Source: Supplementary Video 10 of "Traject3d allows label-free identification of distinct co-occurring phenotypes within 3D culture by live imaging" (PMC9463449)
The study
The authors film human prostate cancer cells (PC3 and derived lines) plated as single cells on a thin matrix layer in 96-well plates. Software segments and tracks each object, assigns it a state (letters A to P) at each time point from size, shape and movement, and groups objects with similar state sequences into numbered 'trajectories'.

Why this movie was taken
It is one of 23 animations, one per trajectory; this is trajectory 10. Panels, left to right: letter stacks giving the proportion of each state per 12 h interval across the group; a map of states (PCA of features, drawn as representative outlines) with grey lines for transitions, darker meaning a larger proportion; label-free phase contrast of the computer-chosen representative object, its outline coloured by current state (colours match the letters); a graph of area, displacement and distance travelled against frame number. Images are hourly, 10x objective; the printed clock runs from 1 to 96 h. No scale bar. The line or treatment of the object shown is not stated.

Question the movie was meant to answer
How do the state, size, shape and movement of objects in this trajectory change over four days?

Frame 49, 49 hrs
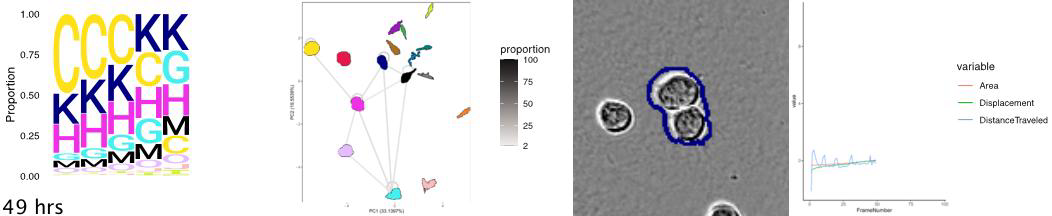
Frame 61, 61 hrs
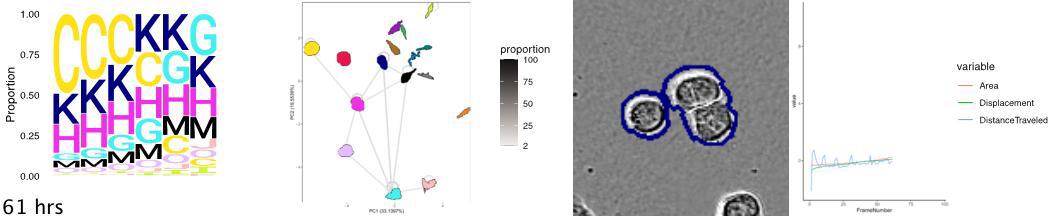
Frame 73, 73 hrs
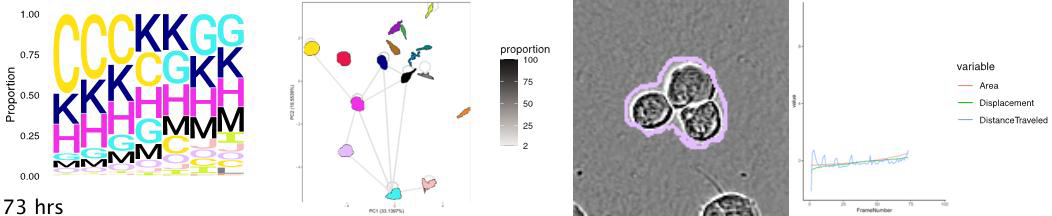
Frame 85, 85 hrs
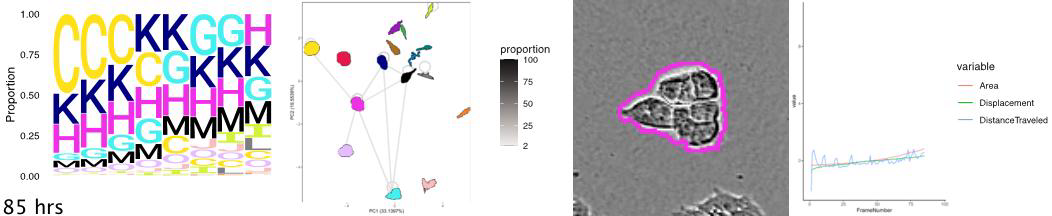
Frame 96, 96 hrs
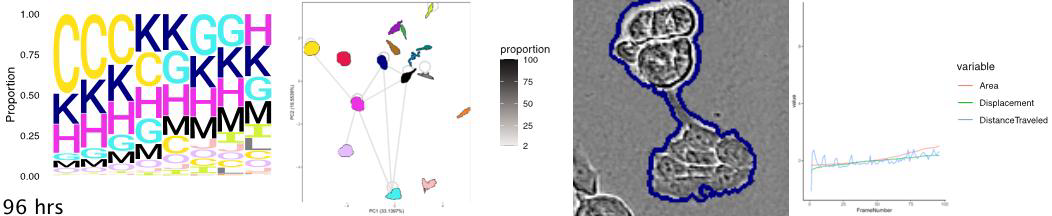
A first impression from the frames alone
Cells disappear into and reappear from the cluster: possible transient cell-in-cell or stacking events. Seen: the upper body shows a smaller and a larger lobe with a bright boundary at 66 to 70 h, one large round profile at 71 to 74 h, then lobes again at 77 h. The third member, tapered at 87 h, is largely missing from the oval outline at 90 h, and a spike is back in the same place by 93 h. Notes favour sliding of overlapping daughters and a protrusion cycle. Inference: reversible engulfment (entosis-like invasion of one adherent cell into another), cells climbing over one another, or mitotic rounding with failed cytokinesis would give the same phase image. Established: entosis depends on cadherin adhesion and actomyosin and can end in escape of the inner cell. Phase contrast cannot separate these.

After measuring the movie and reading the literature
Cells in a small cluster overlap, not vanish
In one small cluster of prostate cancer cells, the line between two cells fades and returns and one neighbouring cell draws out of sight for about two hours, which looks more like cells turning, overlapping and squeezing together than one cell entering another, although these images cannot prove it.

The deciding tests, labelled z-stacks taken minutes apart, cannot be run here. What follows is one cluster and two events in hourly, single-plane phase images.

The first reader saw cells seem to disappear into a cluster and return, and asked whether one was entering another. The appearances are real. The upper body has two lobes with a bright seam at 64-70 h, a single profile at 71-74 h, and lobes again from 75 h, with flicker. The seam score drops from 64-128 to 33-60, within the range of a single cell (median 33, maximum 71), but a lone neighbour reached 96, so this measure is weak. The third member, pointed at 83-88 h, is absent at 89-90 h and back as a spike at 91 h.

The events differ. In the upper body the wall fades but projected area does not fall: 1192-1375 px before, 1358-1452 px during. A lobe hidden wholly inside or above its partner should have cost much of that area. I favour a tilted or out-of-focus wall, at 65%. Against it, the body is also rounder at 72-73 h, which swelling or mitotic rounding would explain; three compartments by 86 h allow a division.

The third member loses visible area gradually: 1044 px at 82 h, 624 at 88 h, none at 89 h, about 400 at 92 h. The whole outline shrinks and recovers. A faint streak remains outside the outline at 89 h, and at 93-94 h dark material lies between the bodies behind the spike. I infer that the cell let go, slid under or between its neighbours, and re-extended a process, at 75%. Its position at 89-90 h is not visible.

A pair nearby is lobed at 33 h (1521 px), round at 36 h (1151 px) and lobed at 38 h (1564 px). Overlap can therefore mimic one cell, though that pair loses area and the upper body does not. Similar on-off seams appear in 2 of 3 other movies opened; whole-member retraction in none, with partial scanning.

Release after entosis is established in other cells, and entry can follow mitosis. No enclosed profile was seen in either event, so I give enclosure about 5%. Video 9 is a better place to look: two cells become one round profile with crescents, though a wrapped doublet would look the same.

The source prints 12-hourly frames of this object without comment; searched passages do not mention engulfment. The result is mostly ordinary: visible lobes are a poor count of cells.

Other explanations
Reversible engulfment (entosis and escape): for, release is established in other cell lines; hourly phase images do not exclude it. Against, no area loss in the upper body, no inner profile with an outer crescent seen in this movie, third member pointed and adherent while it shrinks and back within 2 h. About 5%.
Mitotic rounding or swelling in the upper body: for, rounder uniform profile at 72-73, no area loss, more compartments later. Against, rounding of one lobe would not erase the other. As contributor 40%; as sole cause 15%.
Failed cytokinesis and fusion: the seam returns repeatedly, including before 64. Under 5%.
Focus change alone: neighbour and lower body keep texture. 5-10% for the upper body; cannot explain the third member.
Segmentation artefact: the outline at 89-90 omits a faint process, but the cell body is absent from the raw image too; contributes only to the state label C.
Mistracking or loss of the third cell: against, same place and neighbours on return. Identity of the returning cell is inferred, not labelled.

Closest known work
Nearest opened: PMC9102690 (passages), review; 12-18% of internalised cells released in MCF7/MCF10A, viable for hours; cites Liu et al. 2019, entosis in prostate cancer cells with nintedanib (not opened). Same: reversible disappearance. Differs: closed inner cell proven there, not here.
PMC5505699 (opened by passages): timelapse of entosis during or just after mitosis, with labels and CLEM. Same: adherent neighbours, possible division. Differs: neither enclosure nor mitosis proven here.
PMC10907354 (abstract only): crescent outer nucleus and vacuole; not seen here.
PMC10039078 (abstract only): rotating spherical tissues; rotation was not measured here.
PMC9463449: source paper, opened by passages.
Left as new: only a description of one cluster's seam loss and one member's 2 h retraction, uncommented in print; no new mechanism.

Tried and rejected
Colour-outline segmentation failed on lilac frames and was replaced. Threshold-only areas split or join bodies; seeded watershed fails at 78, 84, 89 and 91. Background phase correlation is noisy; dot tracking mislocked at 93. First Video 9 run crashed on a grey frame, rerun in a check. Seam score has imperfect controls, so it supports but does not carry the argument. Two searches gave irrelevant results.

